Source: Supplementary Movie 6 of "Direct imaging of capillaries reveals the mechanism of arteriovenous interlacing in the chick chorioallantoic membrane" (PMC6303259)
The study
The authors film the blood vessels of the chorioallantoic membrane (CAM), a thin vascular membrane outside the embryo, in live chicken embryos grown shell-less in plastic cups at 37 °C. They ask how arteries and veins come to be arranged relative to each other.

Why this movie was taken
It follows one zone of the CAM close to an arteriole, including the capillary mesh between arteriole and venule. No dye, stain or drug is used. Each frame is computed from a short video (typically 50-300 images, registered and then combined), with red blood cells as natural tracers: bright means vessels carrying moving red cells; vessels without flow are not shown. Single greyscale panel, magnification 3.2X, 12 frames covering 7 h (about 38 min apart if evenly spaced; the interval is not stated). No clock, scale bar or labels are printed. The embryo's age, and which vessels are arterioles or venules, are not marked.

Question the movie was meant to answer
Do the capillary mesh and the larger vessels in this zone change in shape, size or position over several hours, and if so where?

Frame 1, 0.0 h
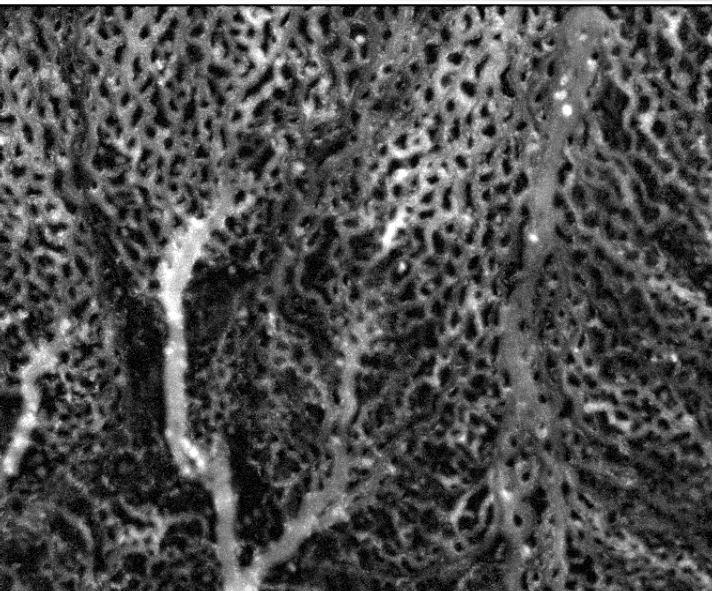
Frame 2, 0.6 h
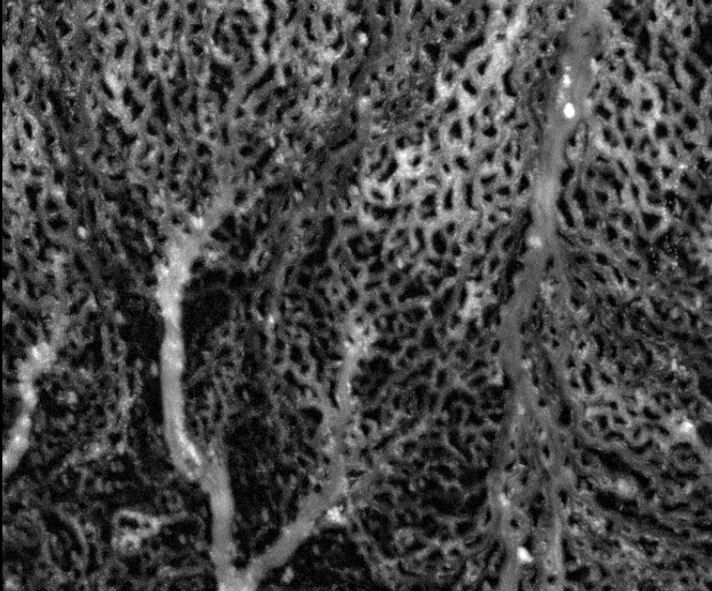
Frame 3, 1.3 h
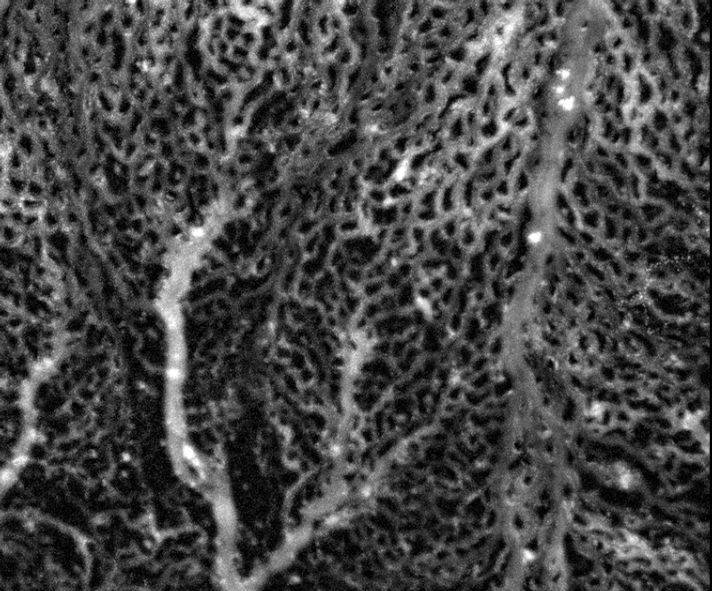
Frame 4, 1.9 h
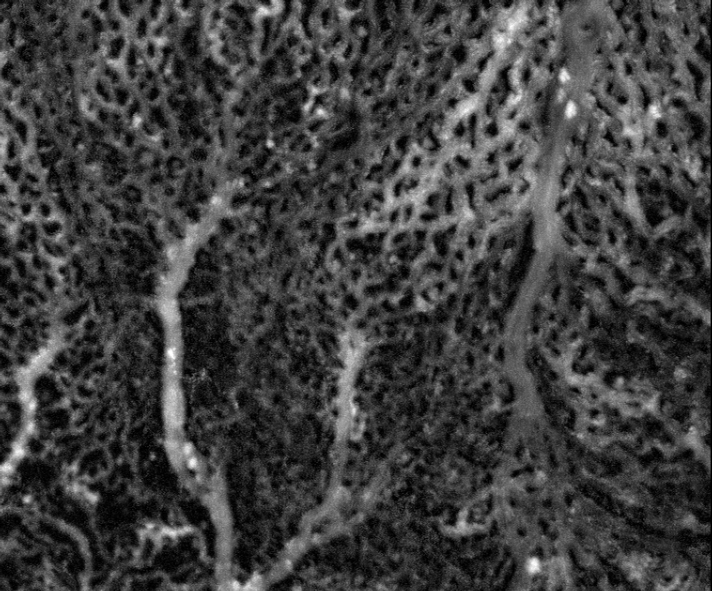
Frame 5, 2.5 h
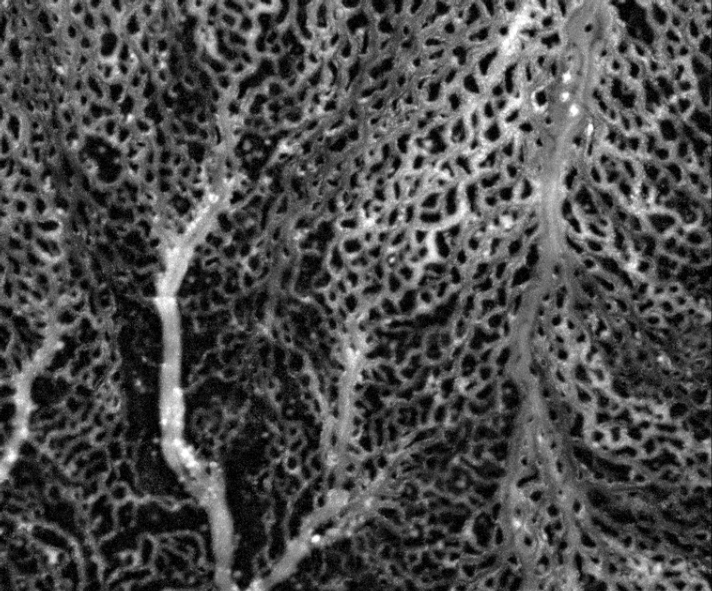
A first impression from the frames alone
The capillary mesh swells more than the vessels crossing it, so the membrane grows non-uniformly. Frames: matched islands and vessel landmarks move apart almost steadily. By the notes' tracking, mesh area rises about 24% overall and about 30% between twig and venule. The venule with its margins spreads only about 5% across, and the left arteriole does not measurably widen. The fork is carried out of the field. Established: the chorioallantoic membrane grows while its mesh is perfused. Inference: growth is concentrated in mesh domains and vessels act as less extensible seams, so arteriole-to-venule spacing could be set by swelling between them. Island number stays about the same from 2.5 to 7.0 h, which suggests existing islands and tubes enlarge rather than new islands being added.

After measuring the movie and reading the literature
Membrane grows; strip along one vein barely widens
Over seven hours this patch of chick membrane grew by about a quarter in area almost everywhere, while the strip along its one small vein lengthened normally but hardly widened; the authors already describe the swelling and the squeezed vein from this same movie.

Tests that could not be run, or went against the finding, come first. Cell division, surface height and bead motion cannot be measured from these movies, so the cause is untested. The arteriole half of the 'seam' idea is weakened: in Movie 4, uniform synthetic growth of 14% already reads as 10-12% across arterioles, and one of three arterioles is no lower than that.

The observation itself stands. The chorioallantoic membrane is a growing sheet whose capillary mesh lies between small arteries and veins. In all 11 steps the field expands, by about 25% in area in total (local median 1.25). A 60-pixel strip along the single venule does not widen (0.002 +- 0.010), while neighbouring spans widen 13-16%. A synthetic uniform enlargement with matching noise returned 12% across the same venule, so this is not a tracking fault. The reader's 5% reflects a wider strip.

Elsewhere the effect is weaker. Three further venules, two in Movie 4 and one in Movie 9, have strips whose mean widening is below both flanks, but they still widen 12-14%, and one Movie 4 venule differs clearly from one side only. So 4 of 4 venules lag in mean, and 1 of 4 fails to widen.

The interpretation is partly right. The venule lengthens by 12%, like the mesh, so it lags in width only. Expansion is not special to the arteriole-venule gap: that mesh grows 1.30-fold, but mesh beyond the venule grows 1.29, upper left 1.28 and lower left 1.31. Spacing may therefore simply scale with the sheet. Island counts of 54 and 52 at 2.5 and 7 h fit enlargement, but fluctuate from 32 to 54 overall and prove nothing.

Why the venule strip lags is open: compression, absorption of islands at the vein's edge, stiffer tissue, or a deepening valley seen from above. The authors' shadowgraph shows veins in valleys. Without a fixed scale, the unevenness is more secure than the absolute 25%.

The source paper makes the main point from this very movie. Fig. 3a shows 0 and 7 h with a displacement field, and its legend says central loops widen, peripheral loops widen less and the venous path narrows; the movie description says the same. Figs 2 and 4 add stills only. What I did not find there is numbers, a map outside the box, or a comparison with uniform growth, which also gives diverging arrows. A later study of older central membrane reports constant area. This is an already reported result with a modest qualification resting on three movies.

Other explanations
1. Zoom, lens, height or global tilt (5% for the unevenness): can give uniform or graded expansion, and so part of the 25%, but not a strip flat across and 12% along. 
2. Topographic valley at the vein with steepening walls foreshortening width (15%): the paper's shadowgraph shows bumps with veins in valleys. Needs roughly 28 degree walls (my arithmetic). Not excluded. 
3. Authors' model, swelling near the flat arteriole compressing and pushing the vein (30% as cause): fits the venule strip. Against: expansion is not peaked in the arteriole-venule gap, and the left trunk's surround is the lowest of six regions (1.175). 
4. Vessel-side remodelling, islands beside the vein absorbed (30% as cause): fits a width deficit; island-by-island loss not tested. 
5. Tracking bias at vessels: rejected for the Movie 6 venule (3%) and Movie 4 venules, but real for arterioles. In Movie 4 uniform growth of 0.14 read as 0.104-0.123 across arterioles.

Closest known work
PMC6303259 (opened), nearest: same movie, same uneven swelling and venous squeeze. Differs: arrows without numbers, and dilation centred near the arteriole. Left as new: the values, similar growth outside the boxed gap, and the venule's normal lengthening. 
PMC8669669, coalescent angiogenesis (opened in part): time-lapse CAM mesh with four-landmark area tracking; reports no significant net area change in central CAM from HH36, and islands lost along new venules. Differs in stage and in constant area. 
PMC4821564 (passages read): CAM grows fastest E8-13 with proliferation; explains net growth, no vessel-scale strain. 
PMC2911408 (abstract opening only): flow-shaped pillars; not strain.

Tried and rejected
Arterioles as equal low-growth bands (my earlier reading): narrowed. Movie 4 arteriole strips read 0.080, 0.067 and 0.106, but the uniform-growth null reads 0.113, 0.123 and 0.104 there; 1 of 3 is no lower than its null, although deficits against own flanks (0.10-0.16) exceed the null's (0.03-0.06) in 3 of 3. Movie 9: one arteriole 0.194 v 0.258/0.296 without a null; the other had n = 3 and is unusable. 
Zoom-only cause: rejected for the venule. Swelling confined to the arteriole-venule gap: rejected. Inextensible vessels: rejected lengthwise. Island counts and venule lumen width: too noisy. Fine strain map (s = 22 px) is patchy around the left arteriole, not read point by point.

